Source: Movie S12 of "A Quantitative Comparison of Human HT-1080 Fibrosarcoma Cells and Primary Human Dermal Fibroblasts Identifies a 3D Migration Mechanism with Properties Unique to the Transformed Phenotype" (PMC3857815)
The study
The authors compare migration, shape and adhesion of human HT-1080 fibrosarcoma cells and primary human dermal fibroblasts, using defined 2D surfaces and 3D hydrogels. The 3D "synthetic ECM" is a poly(ethylene glycol) gel with a mesh of tens of nm, crosslinked by peptides that matrix metalloproteinases can cut and carrying RGD peptide for adhesion.

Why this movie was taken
Most cells in the study were filmed after the gel had swollen overnight (day 1). This one was filmed on day 0, shortly after encapsulation, before cells had formed tracks in the gel. One panel shows an HT-1080 cell in gel of 220 Pa shear modulus with 1000 µM CRGDS; no inhibitor is mentioned. The image is greyscale transmitted light, with no fluorescent marker indicated; whether it is a single plane or a projection is not stated. 22 frames, 10 min apart, printed clock (h:min) 00:00 to 03:30. How long after encapsulation the clock starts is not stated. Scale bar 25 µm.

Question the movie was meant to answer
What do the cell's shape and position do over time in freshly formed gel?

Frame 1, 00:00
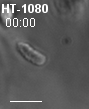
This HT-1080 fibrosarcoma cell sits inside a soft PEG gel whose tens-of-nanometre mesh is far too fine for a cell body or nucleus to squeeze through. To advance, it should have to cut the crosslinking peptides with matrix metalloproteinases, probably including membrane-anchored MT1-MMP, which this line is known to express, and push or pull itself into the space it opens. Integrins can grip the tethered RGD, while actin polymerisation and actomyosin contraction supply protrusion, cortical tension and squeezing. Filming on day 0 asks whether the cell can change shape and move when no earlier tracks exist to follow.

The cell has already departed from the sphere expected of a freshly suspended cell: it is a blunt rod about 25–28 µm long and 10 µm wide, so it has probably begun polarising and making room for itself, although the gel setting around an already elongated cell cannot be excluded. Both ends are rounded, with no long, thin protrusions resolved, and the flanks are slightly scalloped, which suggests a contractile cortex or small blebs. The end toward the open gel is broader and smoother, but one frame cannot say which end leads. Granular contents and a distinct, refractile edge suggest an intact cell; the nucleus cannot be identified with confidence.

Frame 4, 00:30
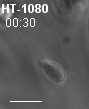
The fibrosarcoma cell is migrating, advancing about 21 µm in 30 min, nearly one body length, with the broader end leading. The nearby speck stays put, so this is not gel drift. It moves by reshaping its body: at 00:10 a compact rear is joined by a narrow, granular waist to a fainter lobe ahead, and by 00:20 the rear has caught up and the body is one mass again. That sequence fits protrusion into a new space followed by actomyosin squeezing the contents, perhaps the nucleus, through a tight spot; MMP cleavage probably opened it, though a pre-existing gap or weakly crosslinked patch would also explain such quick passage.

The cell is now a teardrop with a blunt front, a tapered rear and a faint line behind it, possibly a retraction fibre still holding RGD. A rounded front suggests pressure-driven advance, but fine actin protrusions may be unresolved. Focus changes also affect its contrast, so some movement may be in depth.

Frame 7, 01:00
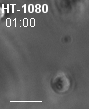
The fibrosarcoma cell has pulled itself together into a near-sphere while still creeping forward, so retraction of its rear now outpaces advance of its front. Its tapered tail shortens step by step, from teardrop at 00:30 to a compact body about 15–17 µm across, and the faint line behind it is gone, consistent with release of rear RGD adhesions and actomyosin contraction. The front gains only roughly half the distance the rear does. The body's centre moves about 11 µm, half the earlier distance, veering from its first heading.

Since the cell becomes wider as it shortens, the surrounding gel must have yielded, by MMP cutting, elastic compression of this soft network, or both. Slowing may mean it is working on intact gel, but that is a guess. The changed focal contrast leaves another possibility: an elongated cell turning into depth, seen partly end-on. A small blunt bulge remains at its former rear, perhaps the last of the tail or a bleb.

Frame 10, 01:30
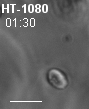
The fibrosarcoma cell has largely stopped travelling and is repolarising: its centre shifts only about 4 µm in 30 min, and partly back toward the side it came from. The bulge at its former rear is absorbed by 01:10, leaving a rounded body. By 01:20 its margin is uneven, perhaps from small blebs or ruffles, and by 01:30 it is a smooth ellipse about 19 by 12 µm. The long axis roughly matches the new displacement, and the end nearest the old front has drawn back, so the cell may be choosing a new leading end.

Such a reversal fits intact gel ahead resisting advance and space already opened behind offering an easier route, though no track is visible here. Actomyosin tension probably reshapes the cortex. The sharper outline means the cell is now better focused, so an elongated body tilting back toward the focal plane could explain some of the lengthening, keeping the earlier end-on reading of the sphere open.

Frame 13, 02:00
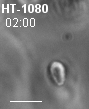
The fibrosarcoma cell repolarises almost in place and then begins to push out a new front. Until 01:50 its centre shifts only about 2 µm while its long axis swings by roughly 20°. In the next 10 min the broad end advances about 4 µm and the other end less than 2 µm, so the cell narrows behind and lengthens from about 17–18 to 19 µm, becoming a teardrop by 02:00. Protrusion therefore starts before the rear follows, as expected when a new front and rear are being set up. The nearby speck drifts about 1.5 µm the same way over the whole 30 min, so gel or stage drift accounts for a minor part of the cell's 4–5 µm displacement. The broad end points toward the side where the speck lies, though about 30° off it.

Actomyosin is probably constricting the narrow end and pushing contents toward the broad one, while integrins on RGD give purchase. The shape resembles the migrating teardrop at 00:30, but a single forward step does not settle whether this end will lead. Such turning suggests a pocket of yielding or MMP-cut gel around the cell; the wider dark margin along its receding flank could be that space, or merely a defocus halo.

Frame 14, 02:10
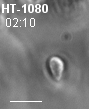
The fibrosarcoma cell has resumed migrating, and the broad end is the front, settling what was open at 02:00. Front and tapered rear each advance roughly 4 µm in 10 min, so the cell moves as a unit and stays about 19 µm long. The speck shifts less than 1 µm, and only sideways, so drift does not explain the forward step. This pace is about half that of the first 30 min.

Matched front and rear movement suggests that protrusion and rear retraction are now coupled. Actomyosin probably contracts the tail, which has sharpened to a point, while RGD-bound integrins supply traction and MMP cutting or compression of the soft gel makes room ahead. The smooth, blunt front again fits pressure-driven advance, though fine actin protrusions could be unresolved.

The dark flank margin travels with the cell, so it is more likely an optical halo than a pocket in the gel, weakening that earlier suggestion. The pale patch behind the tail does not keep its place: it closes from about 8 to 4 µm behind the tip, and it belongs to blurred brightness that was already shifting there before this tail formed. It is probably another cell at a different depth rather than a track.

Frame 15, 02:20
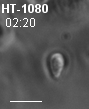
The fibrosarcoma cell keeps migrating broad end first, but more slowly, and it steers as it goes. Front and rear both advance roughly 2.5–3 µm in 10 min, compared with about 4 µm in the previous step, and length stays near 19 µm, so protrusion and rear retraction remain coupled. The nearby speck shifts only about 0.6 µm, too little to account for this. The front swings to one side while the tail swings slightly the other way, turning the long axis by about 10° and pointing the cell closer to the speck, though nothing shows that the speck attracts it.

Such a turn probably reflects protrusion favouring one side of the blunt front, perhaps where gel yields or is cut more readily, with actomyosin and RGD adhesions bringing the rear into line. The pale patch behind the tail has disappeared rather than persisting along the path, further evidence against its being a track.

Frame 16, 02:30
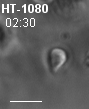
The fibrosarcoma cell keeps migrating broad end first and regains its pace: front and rear each advance nearly 4 µm in 10 min, so the slowing at 02:20 was brief. The speck stays essentially still, so this is true migration. Length holds near 19 µm while the front half widens from about 10 to 12 µm. Most of the widening is a bulge on the speck side, and the tail swings the other way, continuing the turn.

Actomyosin is probably squeezing the tapered rear and driving contents into the front, where one side of the cortex or gel yields more, although a local actin-driven protrusion on RGD would look similar. A focus shift may exaggerate the asymmetry, since the opposite flank is now less distinct. The speck, roughly 10 µm ahead, is not visibly pushed away or pulled in, so if it lies in the gel at the cell's depth, any deformation there is small. That is compatible with local MMP cutting but does not demonstrate it.

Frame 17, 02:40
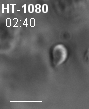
The fibrosarcoma cell keeps migrating broad end first at the same pace, and its rear is now catching up slightly. The front gains about 4 µm in 10 min and the tapered tail somewhat more, so the body shortens from about 18 to 16–17 µm, while the speck moves only about 0.5 µm. The lopsided bulge of 02:30 has merged into a smooth, rounder front, so the cell has moved into the space on that side rather than extending a lasting second protrusion.

Tail contraction and release of rear RGD adhesions probably drive this shortening, with the softened or MMP-cut gel ahead accepting the body. A slight tilt in depth could also shorten the outline. The front is now about 8 µm from the speck, which still is not visibly pushed or pulled, so any deformation there remains small.

Blurred structures beyond the cell also change while the speck keeps its focus, so they are probably neighbouring cells moving at other depths.

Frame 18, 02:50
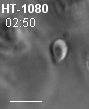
The fibrosarcoma cell keeps migrating broad end first at an undiminished pace, but its front is now outrunning its rear. The front gains about 4 µm in 10 min and the tail roughly 2.5–3 µm, while the speck shifts only about 0.6 µm, so the body lengthens again to about 18 µm. After the rear's catch-up at 02:40, this suggests a mild stretch-and-shorten cycle, though the difference is small and a tilt in depth could mimic it.

The sharp tail has become blunter and the body more evenly oval, so contents are probably less squeezed toward the front, perhaps because rear actomyosin tension has eased. The darker oval inside is clearer and could be the nucleus, but it may be only optical shading.

The front is now only about 4 µm from the speck, which keeps its slow earlier drift and shows no clear push away from the cell. With the speck off one shoulder, the cell no longer steers toward it, further evidence against attraction.

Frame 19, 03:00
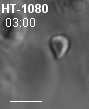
The fibrosarcoma cell keeps migrating broad end first, with front and rear again moving nearly together: each advances about 3–3.5 µm in 10 min and length stays near 17–18 µm. The front half broadens from about 11 to 12 µm and flattens slightly, while the rear narrows back to a point. The easing of rear tension suggested at 02:50 was therefore brief, or only a change in focus. Renewed actomyosin squeezing of the tail probably drives contents forward, and the blunt, wide front suggests that the gel yields sideways as well as ahead, through MMP cutting, compression or both.

The front has reached the speck, which is probably the dark nub on the rim at that shoulder. The nub lies within about 1 µm of the speck's last position although the front has advanced about 3 µm, so the cell has closed on the speck without pushing it ahead. It could be touching the cell or lie at another depth, so neither contact nor uptake can be claimed. The dark oval travels with the body, which fits a nucleus but also optical shading.

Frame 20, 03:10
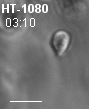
The fibrosarcoma cell keeps migrating broad end first, and its front is again outpacing its rear. The front gains about 4 µm in 10 min and the tail about 2 µm, so the body stretches from about 17–18 to 19 µm while its width holds near 12 µm. This supports the mild stretch-and-shorten cycle suggested at 02:50, although tilt could still contribute. The flattened front has rounded into a smooth dome, probably as pressure from actomyosin contraction fills newly yielding or MMP-cut space, while RGD adhesions may be delaying the narrow tail.

The dark nub is gone from the rim and the cell body now covers the place where the speck lay, so overlap at another depth is the simplest reason for its loss, though uptake or displacement cannot be excluded. With that reference lost, drift is harder to exclude, but blurred structures elsewhere, probably neighbouring cells, do not share one common shift, which argues against it. The dark oval has become mottled shading that reaches toward the tail, weakening its reading as a nucleus.

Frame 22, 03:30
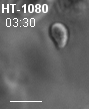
The fibrosarcoma cell keeps migrating broad end first, slowing and then speeding up as it steers onto a new heading. Front and rear each advance only about 2 µm by 03:20, then roughly 4 µm by 03:30. Their matched movement keeps length near 19–20 µm, so this interval adds no support for a regular stretch-and-shorten cycle.

The front swings to one side and the tail to the other, turning the long axis by about 10°. The pointed tail becomes a blunt, slightly curved lobe, and the flank on the inside of the turn straightens. Protrusion probably favours the side where gel yields or is cut more readily, while actomyosin and RGD adhesions swing the rear around. Interior shading again forms an oval in the broad half, but it still cannot be identified as the nucleus.

Since 02:00 the front has gained roughly 30 µm. The cell therefore needs no visible pre-existing track to migrate, and leaves none resolved here. Whether MMP cutting enabled this remains untested without an inhibitor.

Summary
This HT-1080 cell migrated through soft, newly formed gel by repeatedly reshaping a blunt, compact body. At 00:00 it was a rod about 25–28 µm long. It advanced about 21–23 µm by 00:30, passing through a narrow-waisted stage at 00:10, then drew in its tail and was nearly round by 01:00. It stalled from about 01:00 to 01:50, moving no more than 2 µm per 10 min while it turned almost in place, then pushed out a new front and was a teardrop by 02:00. From 02:00 to 03:30 its broad end led for roughly 30 µm, usually at 2–4 µm per 10 min, with the narrow tail following.

The mesh is too fine for the body to pass, so the likely system is MMP cleavage and elastic yielding making space, integrins gripping RGD, actomyosin squeezing and retracting the rear, and pressure or actin extending the front. None of these molecules was visualised here. The study's companion movies support the scheme for this cell type in this kind of gel: cells largely stay in place with the MMP inhibitor GM6001 or the myosin II inhibitor blebbistatin while controls relocate, and cells without RGD change shape but hardly travel. No long protrusions or lasting track were resolved.

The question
The movie answers clearly, for one cell in the image plane. Shape cycles from rod (00:00) through near-sphere (01:00) and ellipse (01:30) to teardrop (02:00–03:30). The cell's centre travels roughly 70–75 µm along its path but ends only about 27 µm from its start, because its heading changes by about 130° (compare 00:00, 01:30 and 03:30). The speck moved only about 5 µm by 02:50, so drift cannot explain this. The answer is partial for depth, since tilt or focus may mimic rounding, and for mechanism, since this cell was filmed without an inhibitor. Without a clock start relative to encapsulation, or imaging of the gel, absence of earlier tracks cannot be verified.

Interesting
First, the cell rounds, pauses and then leaves on a sharply different heading. It may lose one polarity axis and build another, perhaps where gel resists. The turn is certain; its cause is not. Live myosin and F-actin reporters in 3D, with beads to map gel strain, would test this.

Second, it migrates with a rounded front yet presumably must open the mesh. This could combine amoeboid-like, pressure-driven shape with proteolysis. A day-1 cell in a companion movie also alternates between teardrop and near-round forms, so the shape is not peculiar to day 0. I am confident of the shape, not of the mechanism in this cell. Repeating MMP and myosin inhibition on day 0, adding non-cleavable crosslinks and Arp2/3 inhibition, with high-resolution membrane imaging, would separate the contributions.

Third, the speck shifts slowly while the cell is still distant, shows no obvious push as the front nears, is probably still visible as a nub on the cell's rim at 03:00, and is lost by 03:10 where the cell body covers its place. The slow shift could be stage drift or continuing gel swelling; the loss is most simply overlap, but defocus or uptake is possible. Confidence is low. Fluorescent beads in gels with and without cells, imaged in 3D, would distinguish these.

